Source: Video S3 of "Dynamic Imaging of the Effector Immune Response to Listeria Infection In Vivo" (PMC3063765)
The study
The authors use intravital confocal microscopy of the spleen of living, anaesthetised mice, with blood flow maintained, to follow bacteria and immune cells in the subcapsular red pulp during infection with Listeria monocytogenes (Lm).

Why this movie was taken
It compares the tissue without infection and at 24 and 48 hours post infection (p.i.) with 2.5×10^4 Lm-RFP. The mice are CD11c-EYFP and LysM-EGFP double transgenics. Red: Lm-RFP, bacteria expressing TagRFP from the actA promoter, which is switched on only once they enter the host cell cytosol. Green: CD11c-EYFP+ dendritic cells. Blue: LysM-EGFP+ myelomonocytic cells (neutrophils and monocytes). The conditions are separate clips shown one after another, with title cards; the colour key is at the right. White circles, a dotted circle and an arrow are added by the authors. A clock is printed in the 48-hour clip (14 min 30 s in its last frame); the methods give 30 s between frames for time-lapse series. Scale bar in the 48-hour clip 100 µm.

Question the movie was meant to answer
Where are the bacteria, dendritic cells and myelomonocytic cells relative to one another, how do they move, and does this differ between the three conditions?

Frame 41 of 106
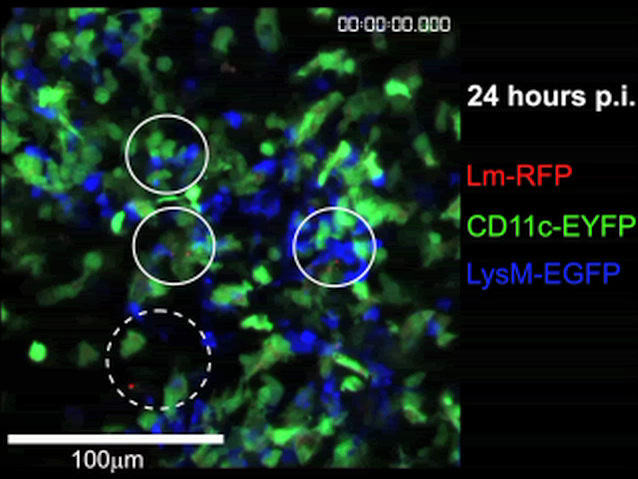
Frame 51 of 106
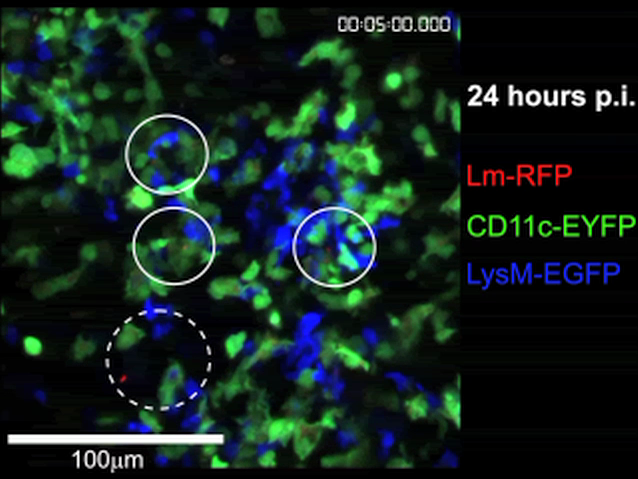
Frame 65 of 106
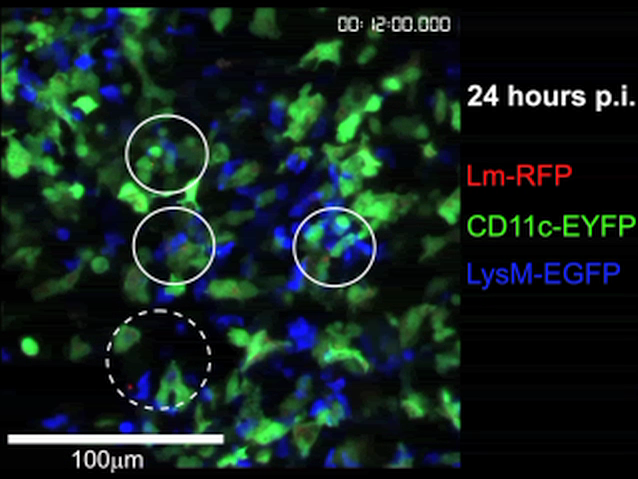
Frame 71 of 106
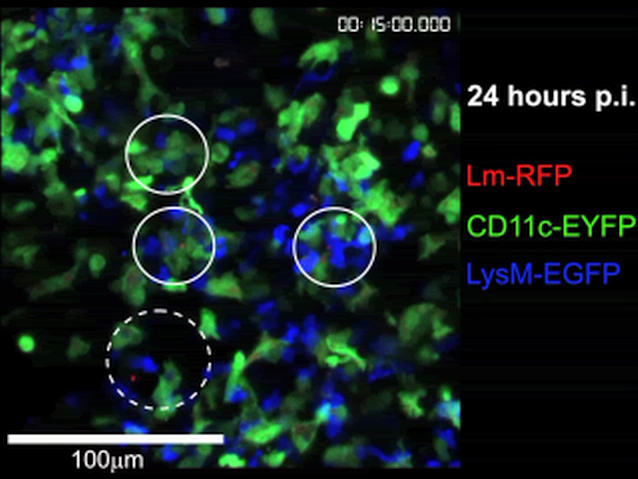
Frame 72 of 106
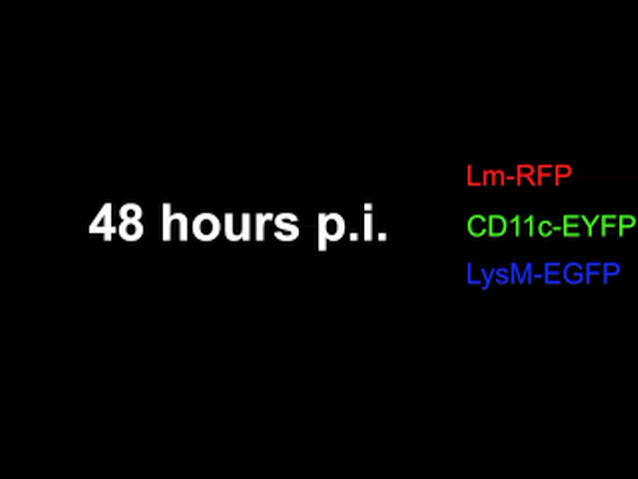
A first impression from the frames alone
The most conspicuous Lm-RFP object lies outside the densest myelomonocytic crowd in both infected clips. At 24 hours the clearest speck lies in a nearly LysM-EGFP+-free patch, while Lm-RFP in the densest focus is faint. At 48 hours the largest clump lies in a less crowded area, while the mass holds smaller separate dots. Recruitment therefore does not simply follow visible bacterial signal. Crowded phagocytes may have reduced or broken up bacteria, actA reporter output may be lower there, the clump may be a newer site not yet surrounded, or dense tissue may absorb and scatter the light. The arrangement is seen; the causes are inference, and there is only one field per time point.

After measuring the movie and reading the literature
Brightest Listeria sometimes sits outside the immune-cell crowd
In one field at 24 hours and one at 48 hours the brightest Listeria object lies outside the densest crowd of neutrophils and monocytes, but most bacterial objects lie inside crowded tissue, other clips are split, and the authors already note that some infected cells draw fewer of these cells than an established focus.

Neutrophils and monocytes (LysM-EGFP+, 'MMC') gather where Listeria grows in the spleen. The reader noted that the most conspicuous bacterial object lies outside the densest crowd at 24 and 48 hours. This is true of one object in each of two clips, with limits, and is not a rule.

At 24 h the dotted-circle speck is the brightest red object for 5.5 minutes with almost no MMC within 10 µm. MMCs then arrive and touch it. At 48 h the clump is the largest object, but MMC cover around it (24-56%) is close to the field's (35-43%); only the core is fully packed.

The counts go against a general claim. Red objects in both clips sit on average at the 79th-82nd MMC percentile, and weighted values do not differ from chance. Without the one object, the pattern disappears. Of four other infected, undepleted clips, S4 24 h agrees by its brightest object, S5 is split, and S4 48 h and S6 disagree.

The reader's cautious statement, that recruitment does not simply follow visible signal, is partly supported. In S5, MMC cover rose by more than 0.2 at 3 of 6 red-rich positions, which are neighbours and nearly one event; it rose slightly at one, stayed level at one and fell at one. Controls could be matched for 4 of 6. This suits infected sites being reached at different times, with established foci competing. Timing and competition over hours are untested here, and the 48 h clump did not gain MMCs.

Killing in the crowd is supported by the paper's depletion data (Figure 5B), but not by this clip: red falls in the core (to 0.70), the clump (0.79) and scattered dots (0.60) alike. Depth, overlap and reporter output cannot be separated without matched depth and a constitutive label.

The authors interpret the speck as tethered bacteria, show the outlying clump in Figure 3A, and write that the signal to join an established focus 'seemed dominant over signals from some infected cells'. What remains is a measurement of two objects and one speck that dims by over half in peak as an MMC arrives, then partly recovers: a single event that a small z movement or overlap could explain.

Verdict: the arrangement is seen in two objects, inconsistent elsewhere, its cause untested, its main idea already in the paper. Low interest.

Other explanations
(a) MMCs reduce bacteria within the crowd (~20%). For: neutrophil depletion raises Lm-RFP intensity and area (Fig 5B; source 3-5 mice per group). Core red at 48 h falls to 0.70 of its start. Against: the outlying clump also falls to 0.79 and scattered upper dots to 0.60, and the field red to 0.91, so the fall is not specific to the core; 2 of 4 other clips have their bright bacteria in dense tissue. Untested: bacterial viability. (b) Optics, depth or display (~20%): unmatched depth and 8-bit overlays; the speck is dimmer with blue on it (rho -0.58) but also brightens with time (rho 0.74). S4 48 h and S6 show bright red can be seen through dense LysM, without excluding loss elsewhere. (c) Lower actA output in the crowd (~5%): untestable without a constitutive label. (d) Chance, 1 object per clip (~5% alone, and it adds to every other reading).

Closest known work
PMC3063765 (source, opened): nearest; states that an established focus dominates over some infected cells and that neutrophil depletion raises Lm-RFP. Left over: only the measured position of 1 bright object in each of 2 clips relative to MMC density, and the single-speck dimming. PMC5958313 (opened passages): liver, day 3, LM-RFP never detected outside region 1 of the focus, MMCs enter or touch cells at the edge; another organ and time. PMC7407081 (opened passages): its introduction describes neutrophils contacting the periphery of Yersinia microcolonies in spleen and position-dependent gene expression; another, extracellular organism. PMC7372224 (abstract only): neutrophil swarms need mutual reinforcement of signals; not Listeria.

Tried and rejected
Speck values after frame 52 in a check followed the dashed circle; redone in a check and checked by eye. S4 24 h values in checks were contaminated by annotations and a title card; replaced by a check. The 24 h negative correlation was rejected as threshold-dependent. The halving of red in an S5 cluster was mostly from subtracting green. Global focus jump at frame 53: rejected. Core-specific loss of red at 48 h: not supported, since red outside falls as well. A check gave no output.

